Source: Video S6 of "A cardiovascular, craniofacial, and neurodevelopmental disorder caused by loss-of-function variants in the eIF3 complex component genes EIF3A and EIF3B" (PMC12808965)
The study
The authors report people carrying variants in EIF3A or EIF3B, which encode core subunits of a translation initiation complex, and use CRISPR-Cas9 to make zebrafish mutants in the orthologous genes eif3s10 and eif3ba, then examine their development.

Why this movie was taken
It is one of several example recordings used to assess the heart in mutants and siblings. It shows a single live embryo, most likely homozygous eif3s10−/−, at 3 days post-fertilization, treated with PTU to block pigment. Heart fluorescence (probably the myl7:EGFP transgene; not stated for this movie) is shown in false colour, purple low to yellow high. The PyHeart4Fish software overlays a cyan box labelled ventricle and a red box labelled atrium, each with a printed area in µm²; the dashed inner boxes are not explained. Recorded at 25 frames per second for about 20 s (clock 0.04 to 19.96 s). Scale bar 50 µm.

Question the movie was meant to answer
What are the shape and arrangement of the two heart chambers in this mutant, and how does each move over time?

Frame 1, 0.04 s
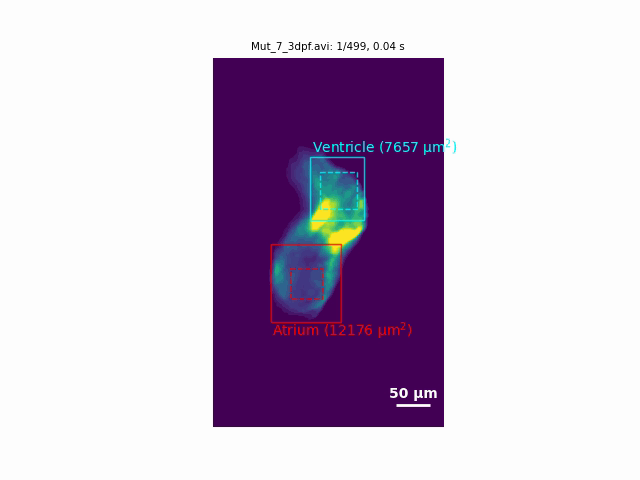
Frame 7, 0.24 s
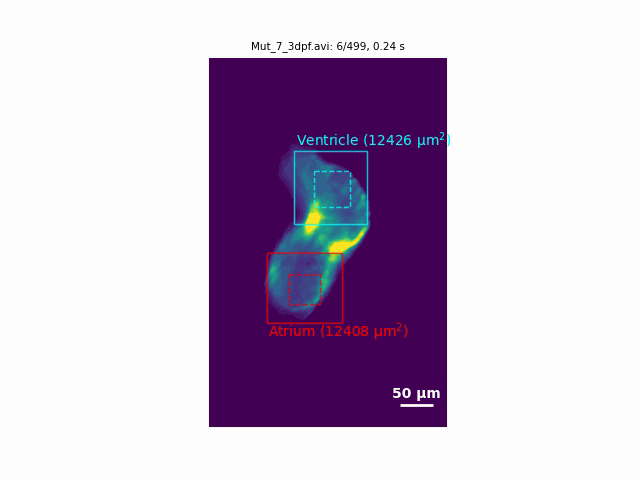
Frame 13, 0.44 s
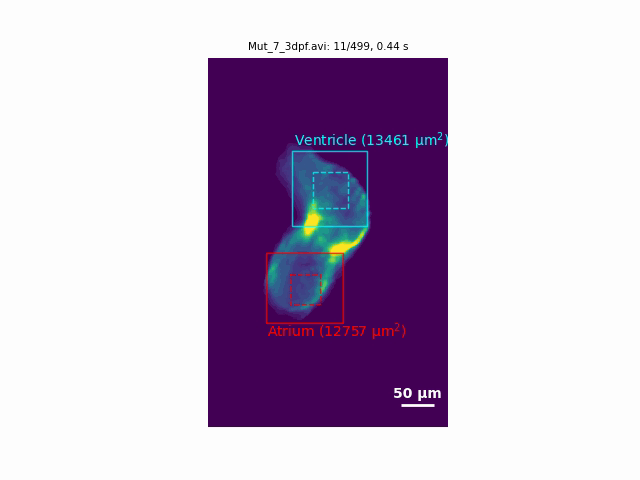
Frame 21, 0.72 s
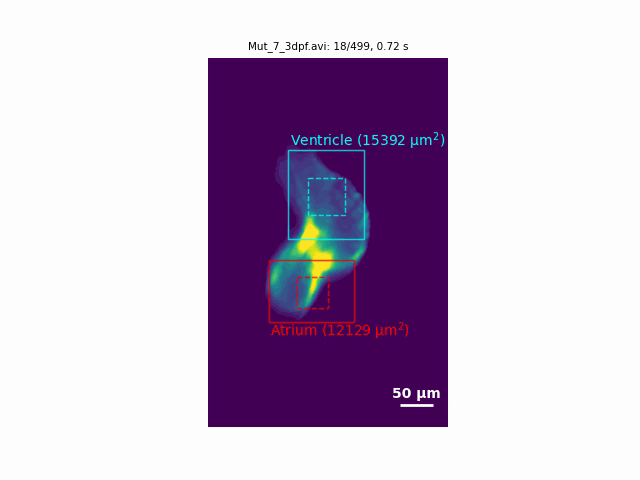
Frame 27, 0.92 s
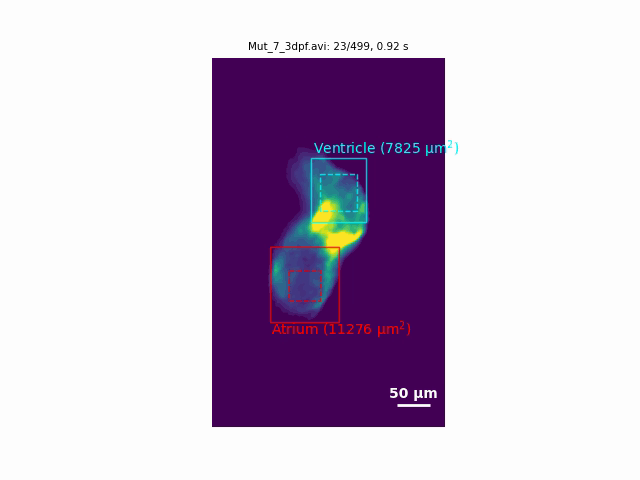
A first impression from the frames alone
Rhythm is about half the wild-type rate, with a true rest phase and slightly variable pauses. Seen: the kymograph shows 22 beats with no gaps, averaging about 0.90 s (range about 0.85-0.98 s). Each cycle has a plateau when neither chamber moves, and every atrial contraction is followed by a ventricular one. The plateau lengthens in a slow cycle (about 5.72-5.92 s). The notes put two wild-type hearts from the same study at 131 and 144 per minute with much less variation. Inference: the added time sits mainly before atrial contraction. That points to slow, slightly uneven pacemaker firing rather than block at the canal. Low sinoatrial calcium or If-type drive caused by reduced translation is one guess. Temperature, anaesthetic and developmental delay are strong alternatives.

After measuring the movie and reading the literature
Mutant heart's uneven beat lies in the pause
In four of four recorded zebrafish embryos lacking a core protein-synthesis factor, the heart beats slowly and nearly all its beat-to-beat unevenness comes before the upper chamber contracts, while the lower chamber follows after an almost fixed delay.

What cannot be tested comes first: the movies show motion, not voltage or calcium, recording temperature was not found, and nothing was paced. The cause is therefore inferred.

The observation holds. After removing repeated frames, the eif3s10 mutant heart beats 22 times in 20 s, 66.5 per minute, with intervals of 866-973 ms (variation 3.5%). The matched wild type beats at 143.6 and the eif3ba wild type at 130.9 per minute, varying 0.5 and 0.9% under the same measurement. The unevenness is real.

Tracking the chambers separately shows where it arises. In 21 of 21 cycles one ventricular contraction follows the atrial one, 244 ms later with an SD of 2.7 ms. The remaining time, up to the next atrial contraction, has an SD of 33 ms and carries all the change in cycle length (slope 0.99; uniform slowing would give far less). Three of three further mutants agree: 64 of 64 cycles coupled, lag SD 5-7 ms against cycle SD 20-115 ms. Across four embryos, 0 of 85 scored cycles dropped a ventricular beat. Intermittent block at the canal does not explain their unevenness.

Several measurements narrow the first reader's account. The atrium-to-ventricle lag is 55-66 ms longer than in the wild types, so fixed slow conduction or slow contraction is present. The active phase, 564 ms, exceeds a whole wild-type beat, so at least 106-146 ms of the slowing is not pause. The length of the rest depends on definition, and the ventricle still fills slowly during it. In two mutants the sign of the ventricular signal is ambiguous, so only the constancy of the lag is claimed. Wild-type variation is too small to locate.

Slow, uneven impulse initiation within a generally slow heart is the best reading, at about 0.55. General delay or poor health is a strong rival as root cause: these embryos are growth-delayed, with more apoptosis. Calcium or If drive is untested, and HCN4 knockdown leaves rate normal by 72 h.

The paper already reports slow, irregular beats and prolonged pauses, plots this rate range, and suggests conduction-system defects, with missing and simultaneous beats in other embryos. I did not find the beat divided, or irregularity scored at 3 dpf. The nearest known case is the DLST mutant, with near-halved rate, normal conduction and rescue by pacing. What remains new is small: in four eIF3 mutants the irregularity sits before the atrium, with fixed coupling. One 20 s recording per embryo and genotypes by file order limit it. Pacing or voltage imaging at the inflow would decide.

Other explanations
1. Dropped beats or variable block at the canal causing the unevenness: about 0.03 for these four movies; 0 of 85 cycles dropped, lag fixed. A FIXED conduction slowing is not excluded and is favoured by the longer lag. Paper Fig 4E shows missing and simultaneous beats in other embryos.
2. Sinus exit block (impulse fired, atrium not captured): about 0.10. Graded pauses of 293-416 ms in the main movie argue against whole skipped beats; mut_8's single 1.57 s cycle (usual about 1.1-1.2 s) is not twice the usual. Not excluded without voltage imaging.
3. Developmental delay, apoptosis or energy shortage slowing both firing and muscle: about 0.35 as root cause, and compatible with slow initiation. For: Fig 3 shows small, growth-delayed embryos with more apoptosis at 2 dpf; slow lag and contraction. Against simple delay: plotted 2 dpf wild types run about 105-135 bpm with regular scores.
4. Temperature or anaesthetic as main cause: about 0.10. Recording temperature was not found; tricaine is stated for still images only. Blinded cohort difference in Fig 4C argues against.
5. Processing artefact: about 0.02; same method gives 2-4 ms SD in wild types.

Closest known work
PMC12808965 (source, opened): same embryos; slow rate, irregularity, pauses; cycle not split, conduction system named.
PMC4335124 (opened), nearest: zebrafish schneckentempo/DLST mutant, 81 vs 143 bpm at 72 hpf, atrium-then-ventricle conduction normal, pacing restores rate, sinus bradycardia from low ATP. Same: near-halved rate, preserved sequence, housekeeping gene. Differs: heart shape and contraction normal there; pacing done; no beat-interval split in the passages read. Left as new: an eIF3 case with an abnormal heart, longer atrium-to-ventricle lag, and irregularity confined to the pre-atrial interval.
PMC9281569 (opened): HCN4/HCN4L knockdown lowers rate transiently, normal by 72 h.
PMC10126419 (opened): pyHeart4Fish arrhythmia and conduction scores.
Abstracts only: PMC7367351, PMC3597335, PMC9642998.

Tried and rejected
Uncorrected frame numbers (one in six repeated). Raw row sums: overlay swamped two mutants. Box size as chamber size: too patchy. Quiet time as rest length: threshold-dependent. Inferring 1:1 coupling from a whole-heart trace: replaced by separate chamber traces. Claim that wild-type variation is shared across the cycle: withdrawn, too small to place. Claim that the mean slowing is mostly pause: rejected. Using ventricular half-relaxation to time the pause across movies: rejected, because in Mut_0pg_2 and the wild types it coincides with atrial filling.

